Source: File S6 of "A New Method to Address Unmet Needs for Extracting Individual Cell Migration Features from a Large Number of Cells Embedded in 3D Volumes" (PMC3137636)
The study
The authors develop software that automatically detects and follows many unlabelled cancer cells in 3D collagen gels, filmed by phase-contrast microscopy (10× objective), to quantify migration.

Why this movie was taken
It is one of three example crops centred on tracked cells. There is one grey-scale panel and no fluorescent marker; cells in focus appear bright. Each frame is a mean-intensity Z projection of a 100×100×5 voxel volume re-centred on the tracked cell (about 78 × 78 µm, at 0.78 µm per pixel in XY and 8 µm per Z-slice). The axes are in pixels. Because the crop follows the cell, its travel shows mainly as movement of the surroundings. The label reads "cell 19", with t from 382 to 718 (apparently the time-point number; stacks were taken every 4 min) and z, apparently the cell's slice position. The cell line and gel are not stated for this file; the only line the paper names is human U373 glioblastoma, in collagen with or without hyaluronic acid.

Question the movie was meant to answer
What do the shape and behaviour of an individual tracked cell in a 3D gel look like over time?

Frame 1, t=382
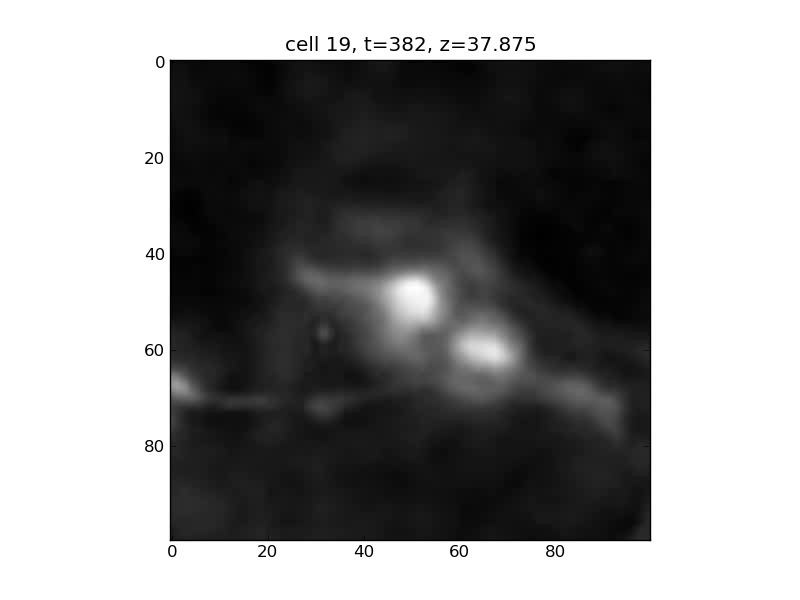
Cell 19 is a cancer cell, possibly U373 glioblastoma, embedded in a collagen gel where it must pull itself through a mesh of fibres. In other mesenchymal-type cells in 3D collagen, actin polymerisation pushes out thin protrusions, integrins anchor them to fibres, and actomyosin contraction draws the body and nucleus forward while the rear lets go. The nucleus, the stiffest part, often limits passage through small pores unless proteases widen them. The movie follows this cell for about 22 h if t counts 4-min stacks, testing how its shape, protrusions and contacts change as it moves.

At the start, the cell is compact but polarised: a bright, thick body roughly 10 µm across extends a single process about 15–20 µm long. A second bright body lies some 15 µm away, and its process points in roughly the opposite direction. The pair could be sister cells separating after a division, two neighbours that have met, or thick parts of one elongated cell; one frame cannot decide. A fine strand runs from near the pair toward another bright body at the crop's edge, probably a long protrusion, although its owner is unclear. No migration can be judged yet.

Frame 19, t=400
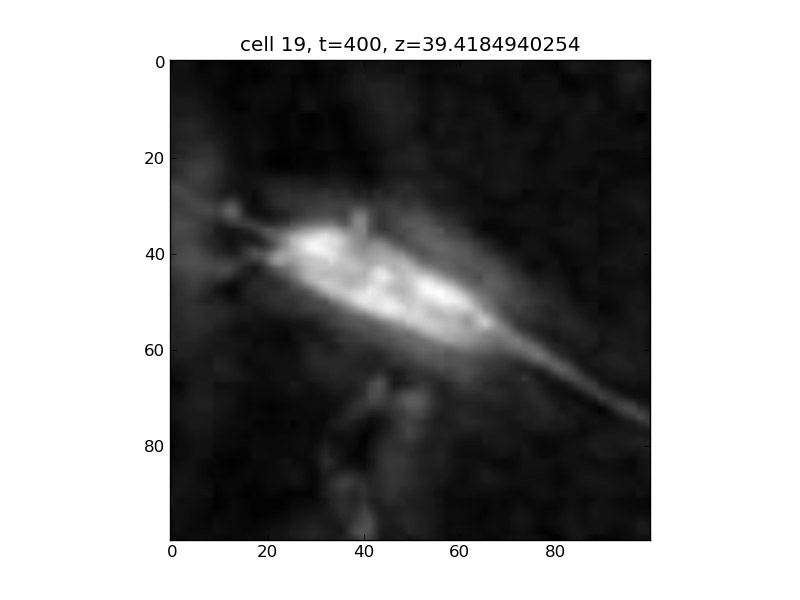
Cell 19 commits to one direction, contracting and then stretching into a spindle over about 72 min. The process on one side is lost within the first 28 min, while the opposite one becomes a long, thin extension reaching out of the crop. Meanwhile both bright bodies shift toward that extension, the trailing one further, so that they close up into one compact body by t=389–391. This argues against separating sisters, but two cells closing up fits as well as two thick regions of a single cell.

The body then lengthens to roughly 40 µm, and its thick area about doubles. Nearby structures slip backward along its axis, so the cell or pair is probably advancing toward its long process, with its front gaining more ground than its rear; gel drift or movement of those structures could contribute. Probably the thin process grips collagen through integrins and actomyosin pulls the body along it. Fine, beaded strands at the opposite end look like retraction fibres left by adhesions slow to release, but could be small new protrusions.

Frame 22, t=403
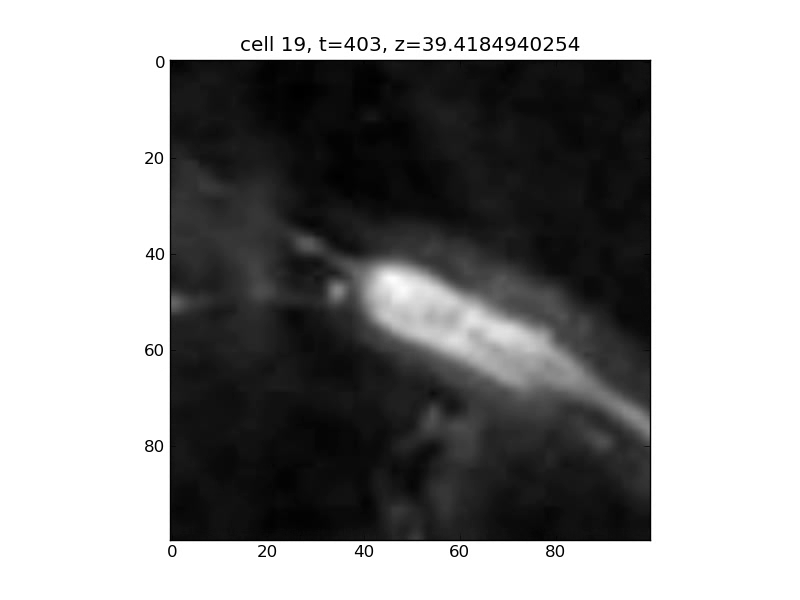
Cell 19 now seems to bring up its rear, in the contraction phase of the cycle that stretched it earlier. Over about 12 min, the trailing end goes from a tapered tip with fine strands to a blunt, rounded edge. It gains roughly 5 µm on the background landmarks, which themselves shift together because the crop re-centres. The base of the leading process widens into a broad taper, as if cytoplasm and perhaps the nucleus were being pushed or pulled into it. Probably actomyosin contraction at the rear moves the body forward while collagen adhesions in the process hold.

Thin beaded strands still trail behind. A compact bead now sits close behind the rear, about 8 µm nearer the cell, against the landmarks, than the streaked bead seen at t=401. If it is the same bead, a retraction fibre is recoiling or being reeled in; a separate bead or a small new protrusion is not excluded. A small side bump is gone within 4 min, perhaps a bleb or brief protrusion. The hollow look at t=402 coincides with a one-slice focus change, so it is not a shape change.

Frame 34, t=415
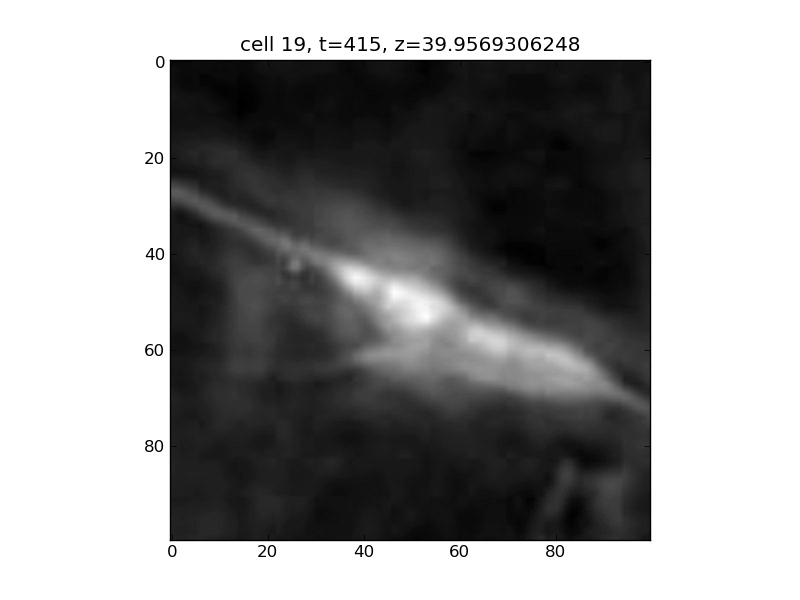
Cell 19 now appears to reverse polarity: the former rear becomes the leading end. One of its beaded strands grows over about 48 min into a thicker, continuous process that leaves the crop, so the new-protrusion reading now looks better for it than my retraction-fibre one. A structure beside the cell shifts about 25 µm toward the old front relative to the crop, mostly after t=405, while the body stays near centre. This fits travel toward the old rear at about 0.5 µm/min, although gel or landmark movement could contribute.

From about t=407 the body pinches into two lobes. The old-rear lobe becomes compact and bright by t=413, then stretches into the new process. The other strand behaves differently: its bead-tipped end is drawn roughly 14 µm toward the cell between t=412 and 414, before a second, fainter process forks from the same side by t=415. A short spur at the waist appears and goes within about 8 min. Probably the new process has gripped collagen and actomyosin is pulling cytoplasm back, with the old process still attached and resisting. The waist could also mark a tight pore, but it reopens the possibility of two overlapping cells pulling apart.

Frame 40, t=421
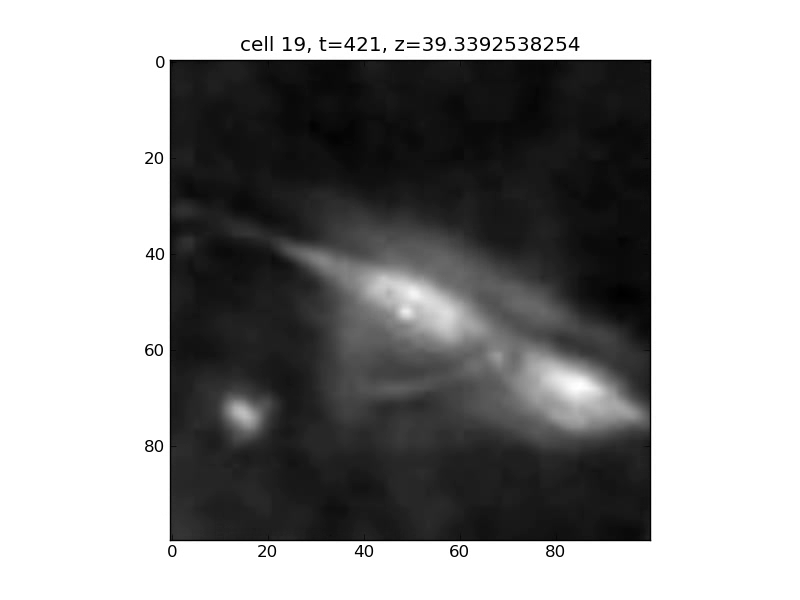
The leading half of the cell 19 complex pulls ahead of its trailing half, still toward the old rear, which supports the reversal. Landmarks shift together toward the old front, and a speck first ahead of the body ends up over the leading lobe, so that lobe gains about 20 µm in 24 min (0.8 µm/min); the trailing lobe gains only about 10 µm. The lobes stay close until t=419, then stand about 30 µm apart with a faint waist between them, although a nearly two-slice focus change at t=420 may exaggerate the suddenness.

Probably the long leading process grips collagen while actomyosin hauls the front lobe along it. Two full-sized bodies now make two overlapping cells moving in file the likelier reading, but one stretched cell with a thick trailing part is not excluded.

The side process at the waist shortens by roughly 10 µm and curves by t=421, as if its far adhesion had released and tension dropped, unless its tip left focus.

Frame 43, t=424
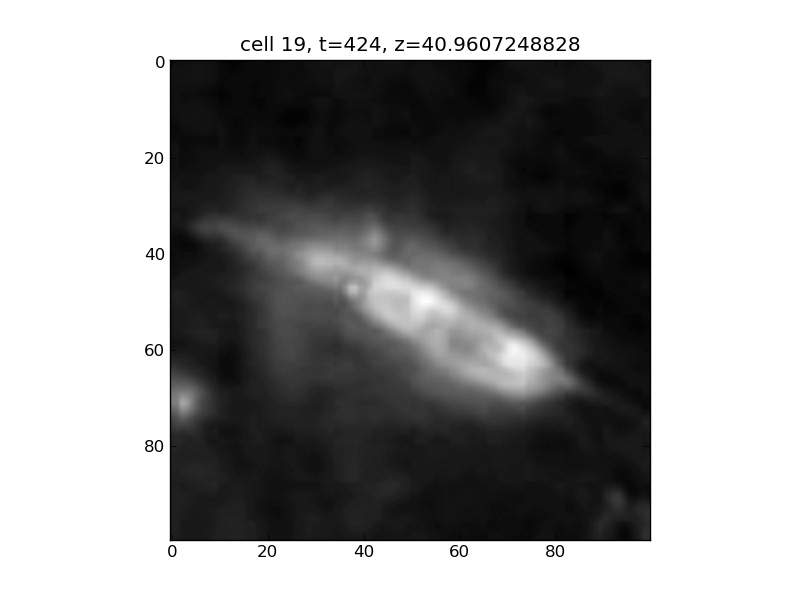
The two lobes join into one continuous spindle, so the cell 19 complex is now closing up rather than separating. The waist fills between t=421 and 422 at an unchanged slice position, so this step is not a focus effect. By t=424 the thick body is about 40 µm long. Joining does not settle identity: its thick area is at least that of the two lobes before they joined, as expected either for two overlapping cells or for one stretched cell redistributing its contents. The two dim compartments inside do not settle it either, since they appear with a one-slice focus change.

Forward travel has stalled: the rear lobe shifts about as much as the background body and nearby speck, so most of the apparent motion is re-centring. Probably both ends stay anchored while cytoplasm, or a second cell body, fills the waist; a thin tail still runs from the rear. The curved side process disappears by t=422 without refocusing, supporting retraction. The leading process looks shorter at t=424, but may have left focus.

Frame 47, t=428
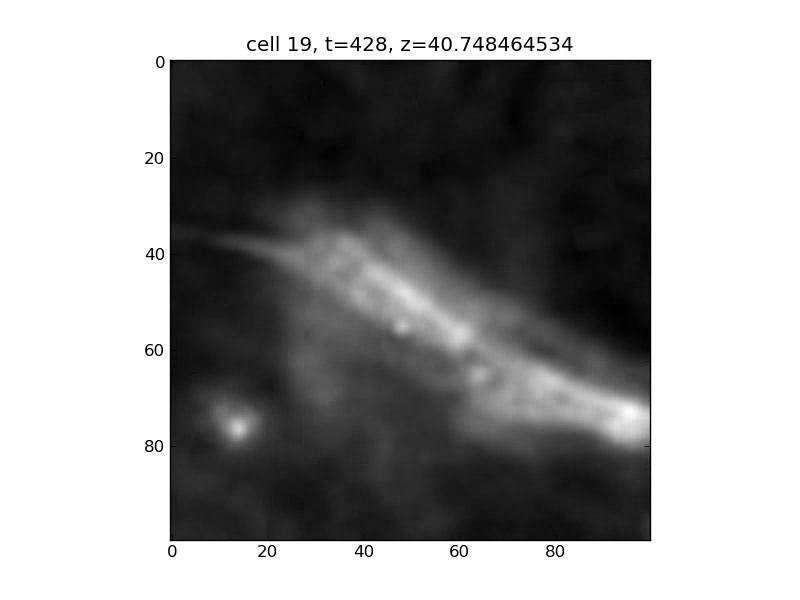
The rear lobe of the cell 19 complex now advances into its own thin tail, reviving the old front as a second pulling end. The tail is hair-thin until t=426, carries a swelling at t=427, and by t=428 is a thick process leaving the crop. Allowing for the landmarks' shift of roughly 7 µm at the last step, that swelling lies where the bright end now sits, so probably material is flowing into an anchored process, with actomyosin supplying the force.

The front lobe barely moves against the landmarks, and its thin process still reaches out past the crop, so it probably holds its grip. The thick part now spans at least 60 µm.

The waist reopens by t=427 without a slice change, so the t=424 joining was only temporary. Opposed pulling fits two overlapping cells parting, but also one cell in a tug-of-war. Small bumps near the waist at t=426–427 could be blebs or brief protrusions.

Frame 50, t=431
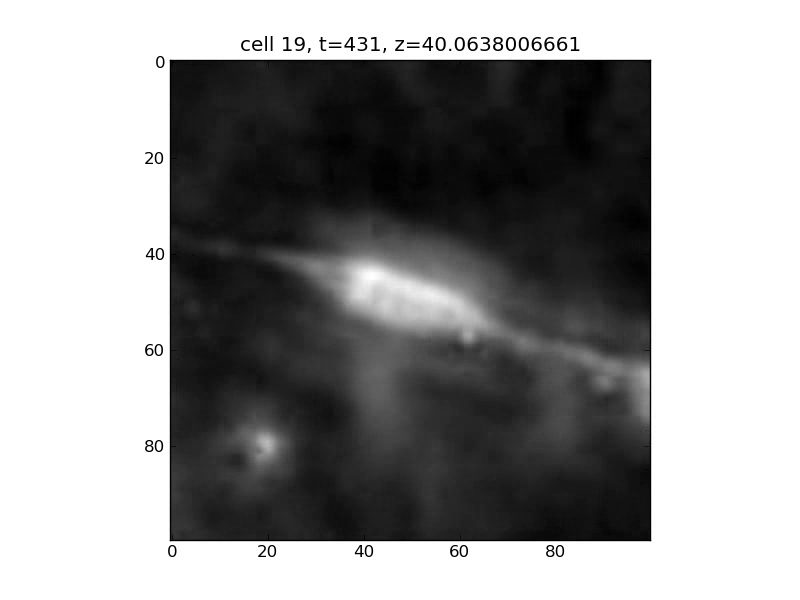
The cell 19 complex now pulls apart into two bodies joined only by a thin, beaded strand, which makes two neighbouring cells the better reading. Allowing for the background body's small shift, the near edge of the departing lobe retreats roughly 20–25 µm in 12 min (about 2 µm/min), while the front lobe stays nearly in place. That edge speed may partly be rear retraction, since the lobe's own front lies outside the crop.

Most of the thinning occurs with the slice position unchanged, so refocusing does not explain it. Probably the anchored outer process pulls that cell away as actomyosin contracts its rear, drawing the strand out like a tail or retraction fibre between the bodies. Two small beads separate as it lengthens, so they may be attached to the stretching surface.

The front lobe becomes a compact, bright spindle about 25–30 µm long and keeps its thin leading process, so it remains polarised. Its thick area is about 280 µm², roughly half or less of the complex's at t=424–428, as expected if a whole second cell had left. The strand is unbroken, so one cell with a drawn-out bridge is not excluded.

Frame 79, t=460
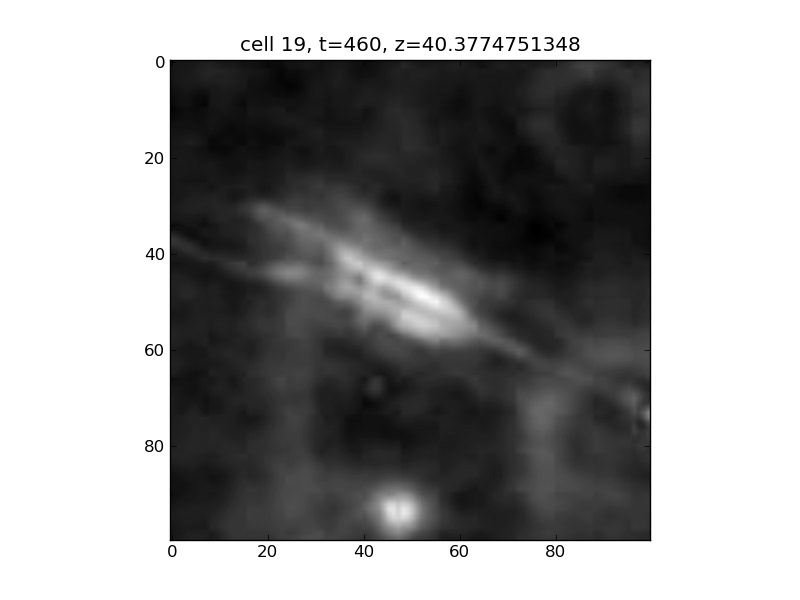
Cell 19 first stays anchored, then makes a short forward burst, as expected of stick-slip movement in a fibrous gel. It gains roughly 10 µm by t=436, slips back about as far by t=450 and pauses. Between t=455 and 460 the round background body and the streak beneath the cell both shift by about 23 µm in 20 min (over 1 µm/min), so the cell has moved along its leading process.

A small swelling on that process keeps pace with the background until t=455, marking a stationary strand that the body then reaches. By t=460 the front is forked, with a new prong 15–20 µm long, and a thin tail trails behind. Probably new adhesions gripped while actomyosin released and pulled in the rear. The two ridges in the body could be folds, or cytoplasm beside the nucleus.

The other lobe stays out of the crop, favouring two cells. The bead beside the connecting strand moves mostly with the gel, so my stretching-surface reading now looks doubtful; a brighter bead travels toward the cell by t=455, perhaps cytoplasm in a retracting strand.

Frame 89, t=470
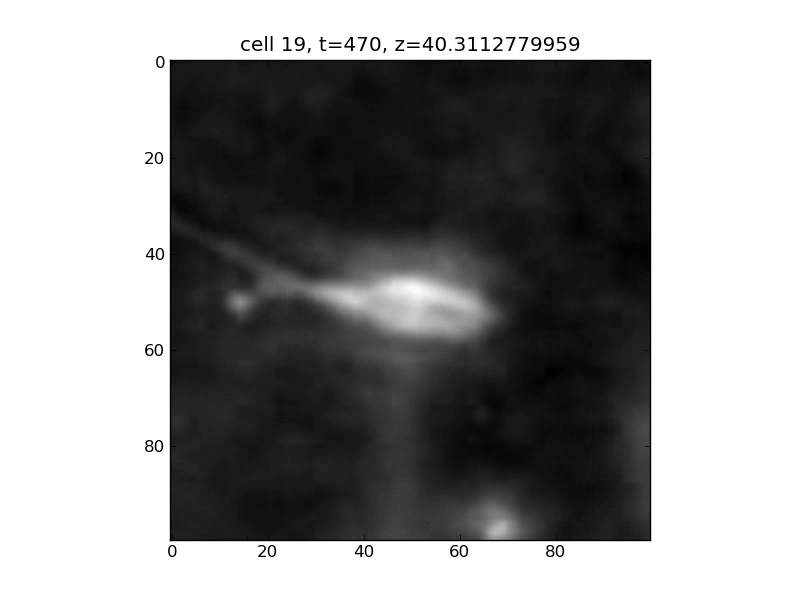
Cell 19 repeats the stick-slip cycle: it consolidates one leading process, pauses, then releases its rear and surges forward. The upper prong disappears by t=462, so the fork was short-lived, and the remaining process thickens into a continuous taper by t=465. Meanwhile the background body and a nearby speck wander by no more than about 8 µm and end within 4 µm of where they began by t=468, so the cell builds its front without net travel, probably because the tail's adhesions still hold.

By t=468 the tail ends in a small bulb. By t=470 it is gone, and the background body and speck have both shifted about 14 µm, nearly all of it in the last 4 min (about 3 µm/min). The tail was visible at almost the same slice position at t=460, so detachment or retraction explains its loss better than focus. Probably actomyosin tension broke the last rear grip and pulled the body forward.

The front now carries a short, bead-tipped side branch near where the process had a stationary swelling, possibly a collagen anchorage site.

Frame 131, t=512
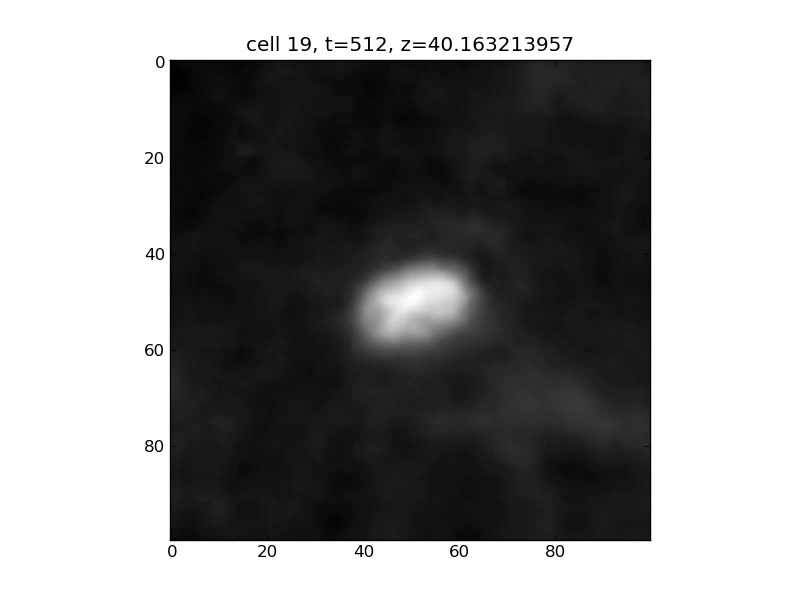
Cell 19 keeps migrating by repeated cycles of extension and contraction, and ends in a compact state with no visible process. The surge continues at first: the background body shifts about 15 µm more by t=471. The side branch is withdrawn by t=472 while the long process, now fork-tipped, swings to a new angle. That process then shortens to a stub in one 4-min step at t=477, and the streak below shifts roughly 15 µm more by t=484 (about 0.6 µm/min). Probably actomyosin pulled the body up to its front adhesions before the next extension.

No front lasts long. A bulb-tipped process seen at t=484 collapses by t=487; a new one grows from t=488 and leaves the crop by t=491. It bends to the other side of the old axis by t=495, shortens by t=497 and regrows by t=502, suggesting repeated steering. A tail lengthens from t=498, leaves the crop at t=503 and is gone by t=505. Travel is hard to measure once the landmarks leave.

Between t=509 and 511 the front thickens and is drawn in, leaving by t=512 a smooth oval about 19 × 12 µm. The slice position is the same at t=509, 511 and 512, favouring retraction over defocus. The similar t=477 state makes a contraction phase likelier than mitotic rounding.

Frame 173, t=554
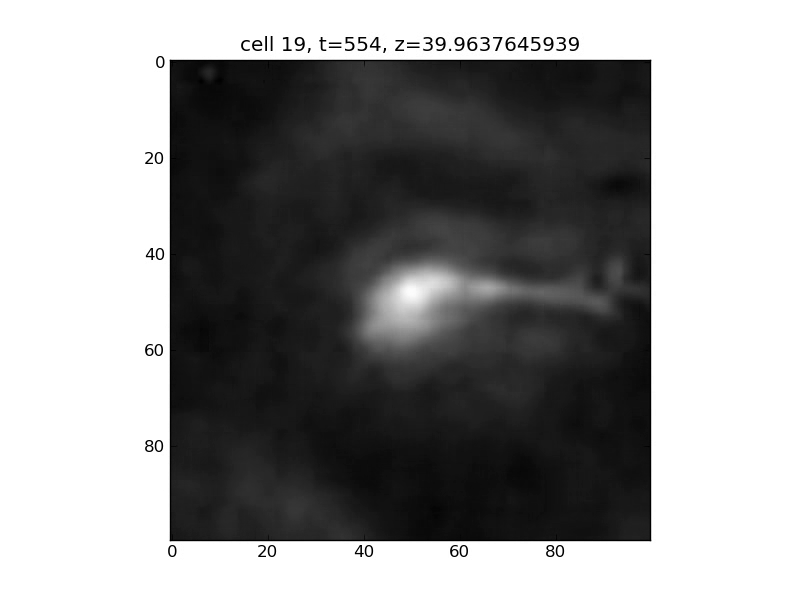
Cell 19 reverses and then searches the gel, building a process, collapsing, and trying another direction. The t=512 oval sends its next process from the former rear: bulb-tipped by t=516 and forked by t=520, it leaves the crop by t=522. By t=526 the cell is a two-ended spindle, with a shorter process behind whose flared tip probably grips collagen. This recovery without division further weakens mitotic rounding at t=512.

Both processes vanish between t=526 and 527, leaving a body about 15 µm across. The slice changes by only 0.4, so rapid recoil is likelier than defocus, as if the grips had failed together. A process then points to the opposite flank at t=528–531 and is nearly gone by t=533. A branched protrusion follows, and by t=547 a long process points roughly 50° away from the t=526 axis, with others at the rear. These collapse by t=551, and by t=554 a fork-tipped process about 25–30 µm long points back near the earlier axis.

Probably competing protrusions test fibres; in a model of 3D migration, weakly anchored ones retract when their adhesions rupture (PMC6980736). A faint streak barely shifts from t=540 to 547, suggesting little lateral travel then. The nearly three-slice drop before t=540 may mean vertical movement of about 20 µm, over half of it undone by t=552.

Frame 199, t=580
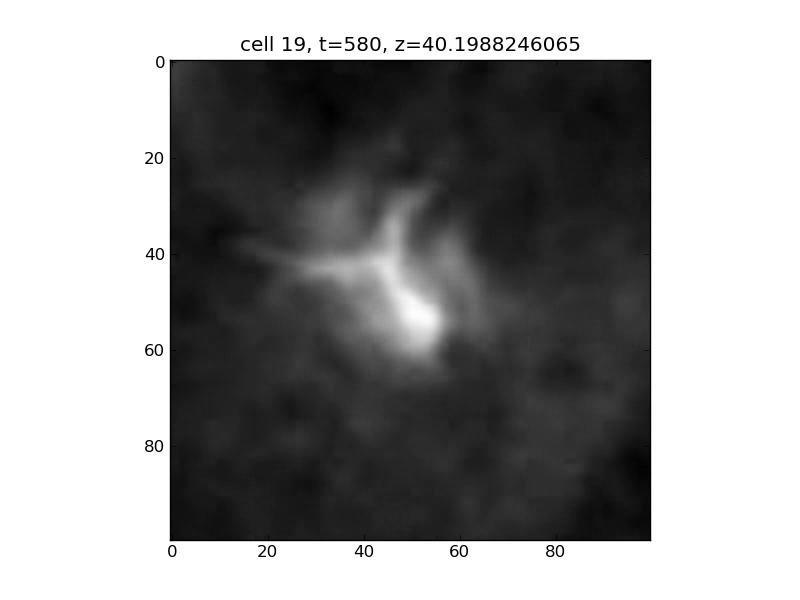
Cell 19 keeps searching, and now builds and dismantles whole fronts within about 20 min. Between t=554 and 558 it withdraws most of its long process and extends two prongs, then one bulb-tipped process, from the opposite side, shifting that way by about 8 µm against a background speck. That process shrinks from view by t=561, and the cell shifts back while a forked, then broad, process stretches at an angle on the first side. A thin tail appears at t=562 and is gone by t=565 at the same slice position, so it retracted or released rather than defocused.

The broad front collapses by t=568, probably by contraction, leaving two rounded lobes. The small beads ahead of them at t=571 are the start of a new forked protrusion, which spreads two arms by t=572–573, becomes a single process by t=574 and is gone by t=575. A single crescent body by t=576 argues against division.

The next process points roughly 90° away from the last and forks into two arms by t=578–580. Surrounding features shift by about 10–14 µm, placing its former tip near the fork. Probably that tip gripped collagen, branched, and let actomyosin pull the body forward.

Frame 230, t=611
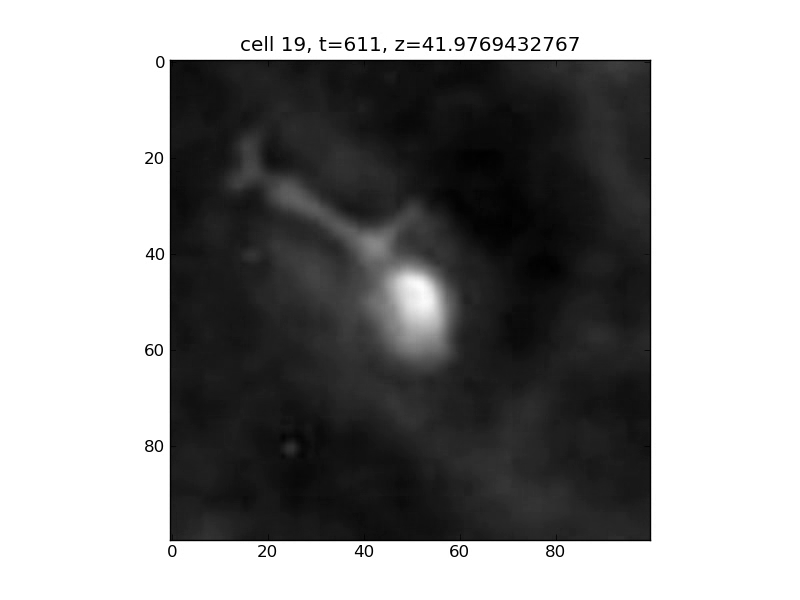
Cell 19 searches with its front for about an hour, then commits to a direction and migrates. From t=585 to 596 a background speck shifts by only about 3 µm, so the body is nearly stationary while it replaces whole fronts. A forked process roughly 30 µm long collapses within 4 min at t=587 without refocusing. Another then grows out of the crop by t=591, shows a side branch only around t=590, and collapses by t=593. The next front sprouts separately from the body's flank at t=594–596, up to about 90° from the first, so the cell starts afresh rather than keeping one arm of the old fork.

The speck then shifts about 25 µm by t=611 (0.4 µm/min), carrying the cell broadly toward that side. A second speck shifts equally in the last 20 min, supporting real travel. Travel continues although fronts still turn over: two arms diverge at t=601, collapse by t=603–604, and a different pair at t=606 shrinks by t=607. The path zigzags, as if actomyosin pulled on alternating collagen grips.

By t=609 a new Y-shaped front has formed. By t=611 one arm is a long, fork-tipped process ahead of a compact oval body, while the other stays a short side branch. The t=606 side process is gone from view by t=608, though a one-slice change could hide it.

